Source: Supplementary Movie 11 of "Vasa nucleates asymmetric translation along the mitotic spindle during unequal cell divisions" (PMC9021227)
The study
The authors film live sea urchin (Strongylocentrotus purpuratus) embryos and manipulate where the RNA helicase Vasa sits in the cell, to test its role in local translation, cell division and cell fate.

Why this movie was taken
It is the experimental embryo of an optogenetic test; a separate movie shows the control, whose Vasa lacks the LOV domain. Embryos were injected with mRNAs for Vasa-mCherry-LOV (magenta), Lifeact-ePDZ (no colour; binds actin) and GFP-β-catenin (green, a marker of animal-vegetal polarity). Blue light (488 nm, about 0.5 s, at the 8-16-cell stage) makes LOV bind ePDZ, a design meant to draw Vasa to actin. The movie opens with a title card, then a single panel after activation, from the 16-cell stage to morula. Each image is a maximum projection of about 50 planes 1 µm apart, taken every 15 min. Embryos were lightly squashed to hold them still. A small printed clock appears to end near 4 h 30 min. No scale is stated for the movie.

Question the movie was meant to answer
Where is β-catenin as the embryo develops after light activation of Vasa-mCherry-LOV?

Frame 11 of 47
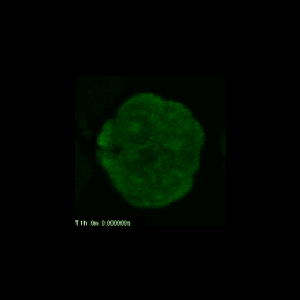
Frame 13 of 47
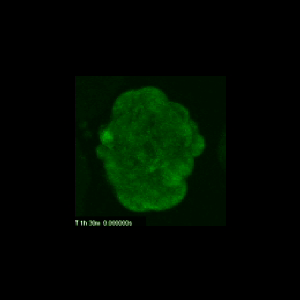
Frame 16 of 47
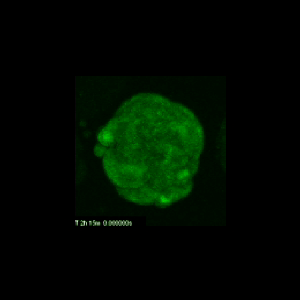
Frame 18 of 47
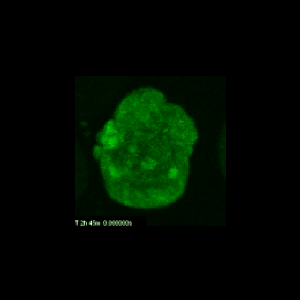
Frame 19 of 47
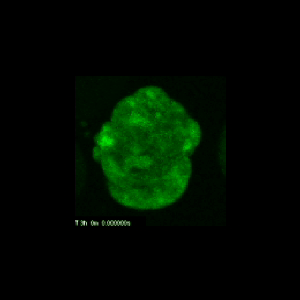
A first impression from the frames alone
Β-catenin keeps its micromere focus but the wider vegetal gradient never forms. Seen: nuclear-like GFP-β-catenin patches form and return in cells far from the micromeres, including presumptive animal cells. At 4 h 30 min only the micromere group clearly stands out, and the remaining vegetal and animal halves stay about equally bright. My notes record that the control, also expressing GFP-β-catenin, builds a two- to three-fold vegetal excess by 4 h 30 min. Known: β-catenin is normally stabilized vegetally and cleared animally. Inference: displacing Vasa may uncouple an early, micromere-autonomous stabilization from its later extension to macromere descendants and from animal clearance. This is one embryo of each kind, and dose, squashing or delayed development could also flatten the gradient.

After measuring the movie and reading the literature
Embryo with displaced Vasa lacks normal β-catenin gradient
In one light-activated sea urchin embryo, β-catenin never becomes clearly stronger in the half near the small bottom-pole cells, as it does in the one control embryo; the paper already reports this, and the two embryos differed from the first frame.

Tests that would assign a cause could not be run: there is no light-off embryo, no second experimental movie and no nuclear marker. What follows describes one embryo and one control.

In a normal embryo β-catenin accumulates in vegetal nuclei, first micromeres, then macromere descendants (PMC3827468). An injected GFP version first enters all nuclei and is then removed from the animal side (Weitzel 2004, as cited in PMC8034878). The control follows that course: animal cells show nuclear-like GFP until about 2 h, then darken.

The light-activated embryo does not. Micromeres excluded, the vegetal-to-animal ratio is 0.83-1.05 in 19 of 19 frames, while the control's merge panel climbs from 1.13 to 2.19. The control's single channel gives 3.35, but its background is clipped. Patches recur in both halves with equal contrast at 210 min. Some measurements cut against complete flatness: a looser region gives up to 1.17 (near/far thirds 1.39) at 165 min, gone by 270 min, and at 210-240 min there is a 1.3-1.4-fold sideways bias. The observation stands as "no lasting gradient along this axis".

The interpretation says an autonomous micromere step survives while its spread fails. A focus does persist, and late single-channel green there exceeds Vasa-mCherry, so it is not merely a small-cell effect. But it is weak from the start (merge 1.68 against the control's 2.09) and ends at 1.30 against 3.20. Asymmetry is low at every level, not cleanly separated into two steps.

Delay alone fits poorly. The control is at 1.3 after its first division trough and above 1.7 after its third; the experimental embryo, slower but at least two rounds in, stays at 0.94-1.07 between 165 and 240 min. Its troughs are weak and cells were not counted. Poor health is harder to dismiss: cells are large and uneven, and a reviewer raised similar doubts about the membrane-Vasa embryos. The embryo is also flat at 0 min, and the pre-activation panels already differ, though at unmatched stages.

The paper reports the finding. Figure 7f appears to show this embryo, calls β-catenin "uniform or random" (stated n = 8, against 10 controls), and marks the micromeres and ectopic patches. Figure S11c repeats the loss with tethered Vasa. Loss of animal restriction is also known from Axin knockdown and PKC inhibition. What is unprinted is a small, non-growing micromere excess in one embryo. A dark control of the same injection, filmed from before activation, would decide.

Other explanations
These overlap and do not sum to 100%.
1. Embryo health, injection or squash (about 30%). FOR: large, uneven cells at 3-4 h; sideways bias; a reviewer called the related membrane-Vasa embryos younger-looking and abnormal and asked why animal β-catenin was nuclear; the authors cited angle and squashing and did not answer the β-catenin question. AGAINST: the control was squashed too; stated n = 8. Bad cleavage could also follow from Vasa displacement.
2. Pre-existing difference in expression, stage, or LOV activation by earlier 488 nm imaging (about 20%). FOR: flat in frame 1; Vasa-LOV already weak on spindles before activation. AGAINST: pre-activation stages are not matched.
3. Developmental delay alone (about 10%). Test run: patch-contrast troughs mark divisions, clearly in the control (30, 75, 135, 210 min), weakly in the experimental embryo (about 75, 135, 255 min). After its first, second and third troughs the control merge ratio is 1.29-1.33, 1.41-1.54 and 1.72-1.88. The experimental embryo, between its later troughs (165-240 min, at least two rounds in), is 0.94-1.07. AGAINST delay alone; but it is slower, and true cell number was not counted.
4. Display scaling (under 5% as a full explanation): it inflates the control, but the merge panel still gives 2.2 against 1.0.
5. The reader's uncoupling of a micromere step from its spread (about 10%). FOR: a focus does persist, and late single-channel green exceeds red. AGAINST: it is weak from the start and does not strengthen.

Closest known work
Nearest: PMC9021227 (opened, source). Same experiment and result ("uniform or random"). Left as new: only the ratios, the non-growing micromere excess and the difference at 0 min, all from one embryo.
PMC8034878 (opened, passages): Axin knockdown gives nuclear β-catenin::mCherry throughout; it states that β-catenin::GFP first enters all nuclei and is then lost anteriorly (Weitzel 2004, not opened). Same: animal restriction lost. Different: destruction complex, no Vasa.
PMC4416383 (opened, passages): PKC inhibition puts β-catenin in all nuclei at the 16-cell stage, linked to cortical actin. Different: drug, no Vasa.
PMC3827468 (opened, passages): normal order micromeres, macromeres, veg2, and vegetal Dishevelled.
PMC11661853 (opened, passages): normal vegetal restriction of tagged β-catenin in P. lividus; photo-controlled translation block.

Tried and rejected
Ellipse regions with a loose micromere box included background in the micromere value; replaced by a mask. Its higher V/A values are reported, not hidden. Laplacian spot counts: noise at the smallest scale, dropped. Otsu masks of the control's green lost the dim animal half. Outline solidity as a division clock did not mark divisions in the control, so it was not used. Single-channel against merge intensities rise roughly together with a pedestal, so exact linear ratios cannot be recovered.

